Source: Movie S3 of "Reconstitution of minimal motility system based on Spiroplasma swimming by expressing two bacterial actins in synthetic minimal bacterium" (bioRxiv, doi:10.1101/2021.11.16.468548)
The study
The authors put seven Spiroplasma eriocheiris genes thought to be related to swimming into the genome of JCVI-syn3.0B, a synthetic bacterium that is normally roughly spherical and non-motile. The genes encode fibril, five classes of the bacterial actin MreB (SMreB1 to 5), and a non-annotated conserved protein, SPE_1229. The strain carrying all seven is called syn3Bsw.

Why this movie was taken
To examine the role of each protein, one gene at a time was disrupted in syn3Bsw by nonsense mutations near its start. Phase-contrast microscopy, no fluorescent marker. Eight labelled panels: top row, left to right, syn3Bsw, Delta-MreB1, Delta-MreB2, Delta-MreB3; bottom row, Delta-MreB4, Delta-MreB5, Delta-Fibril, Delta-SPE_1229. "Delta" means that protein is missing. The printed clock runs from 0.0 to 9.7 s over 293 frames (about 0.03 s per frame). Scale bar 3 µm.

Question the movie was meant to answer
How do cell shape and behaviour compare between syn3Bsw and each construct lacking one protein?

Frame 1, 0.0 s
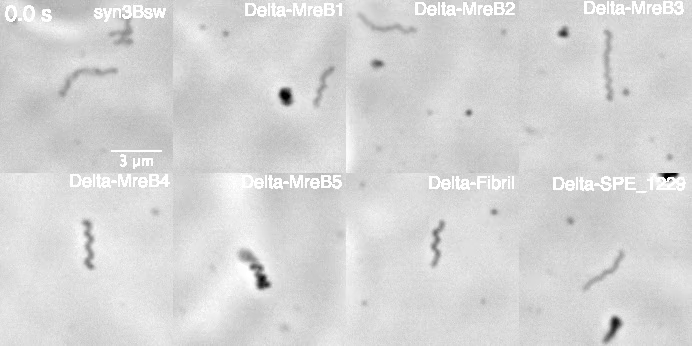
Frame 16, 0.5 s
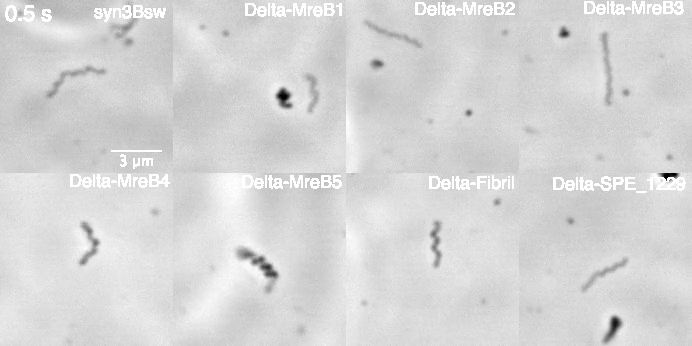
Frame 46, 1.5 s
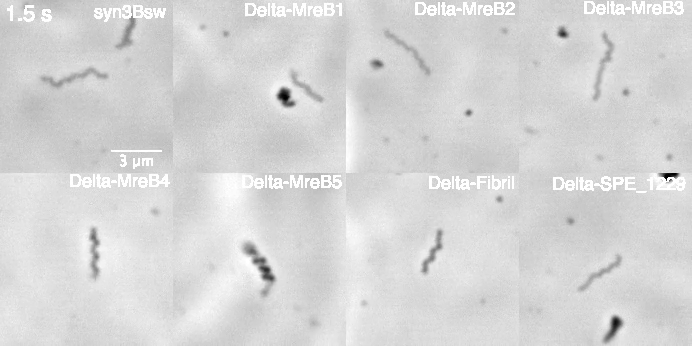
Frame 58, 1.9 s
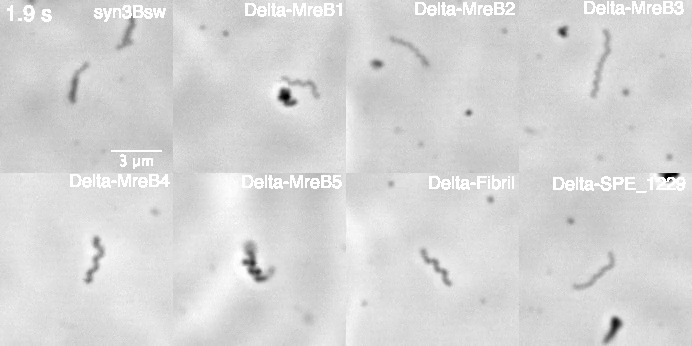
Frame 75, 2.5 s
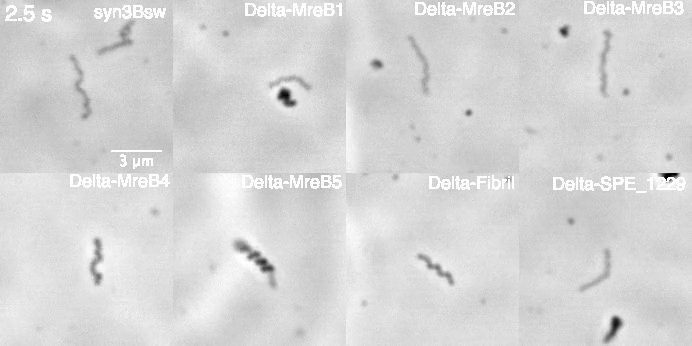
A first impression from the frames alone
A cell lacking MreB2 advances end-first about 7 µm in 4.8 s, with several bends starting at its leading end. Seen: the cell crosses its panel roughly along its own axis while specks in the same panel stay put, so stage drift is unlikely. Bends at about 1.0, 3.3, 4.0 and 4.5 s begin at the leading end, and those that travel run rearward. Known: in Spiroplasma, kinks running rearward along the body drive swimming. Inference: the remaining six proteins propel this cell, so MreB2 is not needed for thrust here. This cell and the MreB1 mutant travel much farther than the chosen syn3Bsw cell, which ends near its start. One cell per strain cannot show that the loss improves swimming.

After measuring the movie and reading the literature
Cell lacking MreB2 swims, kinks run backward
One synthetic minimal-bacterium cell carrying six of seven Spiroplasma swimming genes (MreB2 disrupted) moves about 7 µm along its own axis in 4.8 s while 11 of 12 detected bends run from its front to its back; the paper already plots this cell's travel and reports that losing MreB2 makes no significant difference.

What could not be shown comes first. There is one Delta-MreB2 cell and no energy-depleted control, and the test that each forward step follows a bend came out null within the swimming run. That bends drive this cell is therefore inference from known Spiroplasma biology, not a result of this movie.

Spiroplasma swim by sending a bend, the boundary between left- and right-handed helix, from front to back. The authors moved seven candidate genes into a non-motile synthetic bacterium and disrupted them one at a time. The first reader noticed that the cell lacking MreB2 crosses its panel end-first, with bends starting at its front.

That is what the pixels show. The 3.3 µm cell moves 6.8 µm in 4.8 s, almost all along its own turning axis. Eight of nine half-second blocks are forward. The specks used as a drift control are stuck to the glass and exclude stage drift only, but tracked particles show no common drift comparable with the cell's. Of 12 detected travelling bends, 11 run rearward at about 6 µm/s; a simpler index agrees in sign but not in significance. After frame 144 the cell nearly stops and the rearward bias is gone (1:4), though those events are few and weak. A cell with only MreB5 and MreB4 also pairs rearward bends (19:6) with forward travel.

The strain comparison should not be pressed. The displayed syn3Bsw cell ends 0.45 µm from its start, but the ten-cell traces show other syn3Bsw cells reaching about 8-9 µm, and most Delta-MreB2 cells moving little.

The source paper contains the main point. Fig. 2A overlays this very cell, and the text says that only loss of MreB5 changed behaviour significantly. The 5-4 and 5-1 pairs swim without MreB2, and front-to-back kinks are textbook. Fig. 4 is a model drawing; the protein gel does not separate MreB1 from MreB2 by label. The finding is ordinary.

One idea went beyond the paper: that travel depends on how one-sided the kinks are. I tested it further and it weakened. Bias and axial speed correlate across ten cells (r 0.71, p 0.02), but the direction fits in only 7 of 10, the held-out Delta-MreB1 cell does not fit, and within cells 1-s blocks show no pooled link (r 0.16, p 0.25). It stays a weak lead for many-cell kymographs.

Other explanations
1. Flow or stage drift (about 3%). For: the specks named by the first reader are stuck, so they do not test flow. Against: tracked particles show no common drift comparable with the cell's, and motion stays along a turning cell axis.
2. Brownian motion of a flexible filament (about 3%). For: single steps are noisy. Against: 8 of 9 blocks forward, sideways motion tiny.
3. Active thrust that does not depend on the visible bends, for example helix rotation below this resolution (about 20%). For: axial speed is similar with and without a mid-body bend (1.30 and 1.53 µm/s), and the block test within cells is null. Against: the stall coincides with loss of rearward kinks.
4. Loss of MreB2 improves swimming (about 5%). For: this cell and the Delta-MreB1 cell (6.1 µm net) end farther from their start than the displayed syn3Bsw cell (0.45 µm net, 2.87 µm maximum). Against: the ten-cell traces in Fig. 2A show several syn3Bsw cells reaching about 8-9 µm, and most Delta-MreB2 cells moving little.

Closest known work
Nearest: PMC9710875 (opened), the published version. Same experiment, same conclusion on single-loss strains. Left over: per-cell kink direction in a deletion strain, which the parts read do not give.
PMC9663586 (opened at passages): Spiroplasma citri genes in Mycoplasma capricolum; some clones with MreB2 undetected still formed kinking helices. Differs: no transformant swam.
PMC8432965 (opened at passages) and PMC5289999 (opened at passages): in Spiroplasma kinks start at the tapered front and run rearward; 30 of 35 swimmers went tip-first; the dumbbell is proposed to give direction. Differs: native cells with a tip.
PMC13310574 (opened at passages): review; MreB5 with MreB1 or MreB4 reconstructs kink propagation and swimming.
PMC13310577 (opened at passages): kink travelling in MreB4+MreB5 syn3 cells; no directional bias statistics in the passages read.
PMC6244147 (abstract opening only): spiroplasma motility varies strongly between individuals and in time.

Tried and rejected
Space-time asymmetry index: right sign, not significant for this cell (p 0.205), significant for 5-4 (p 0.028), contaminated by the static helix in Delta-MreB4, Delta-Fibril and Delta-MreB5. Step-to-bend lag correlation: nothing significant in frames 1-144. Held-out Delta-MreB1 cell: does not follow the kink-bias rule. Within-cell 1-s blocks: no pooled link. First Delta-MreB1 tracks failed near the dark speck or locked onto background; only the tracking of checks is used. The first multi-panel run crashed. Movie S8 was segmented but its cell coils and tilts, so it was viewed only. Frames after 240 of the Delta-MreB2 panel were not used because the cell overlaps a stuck speck. The cell shortens and darkens around frames 53-62, probably by tilting.

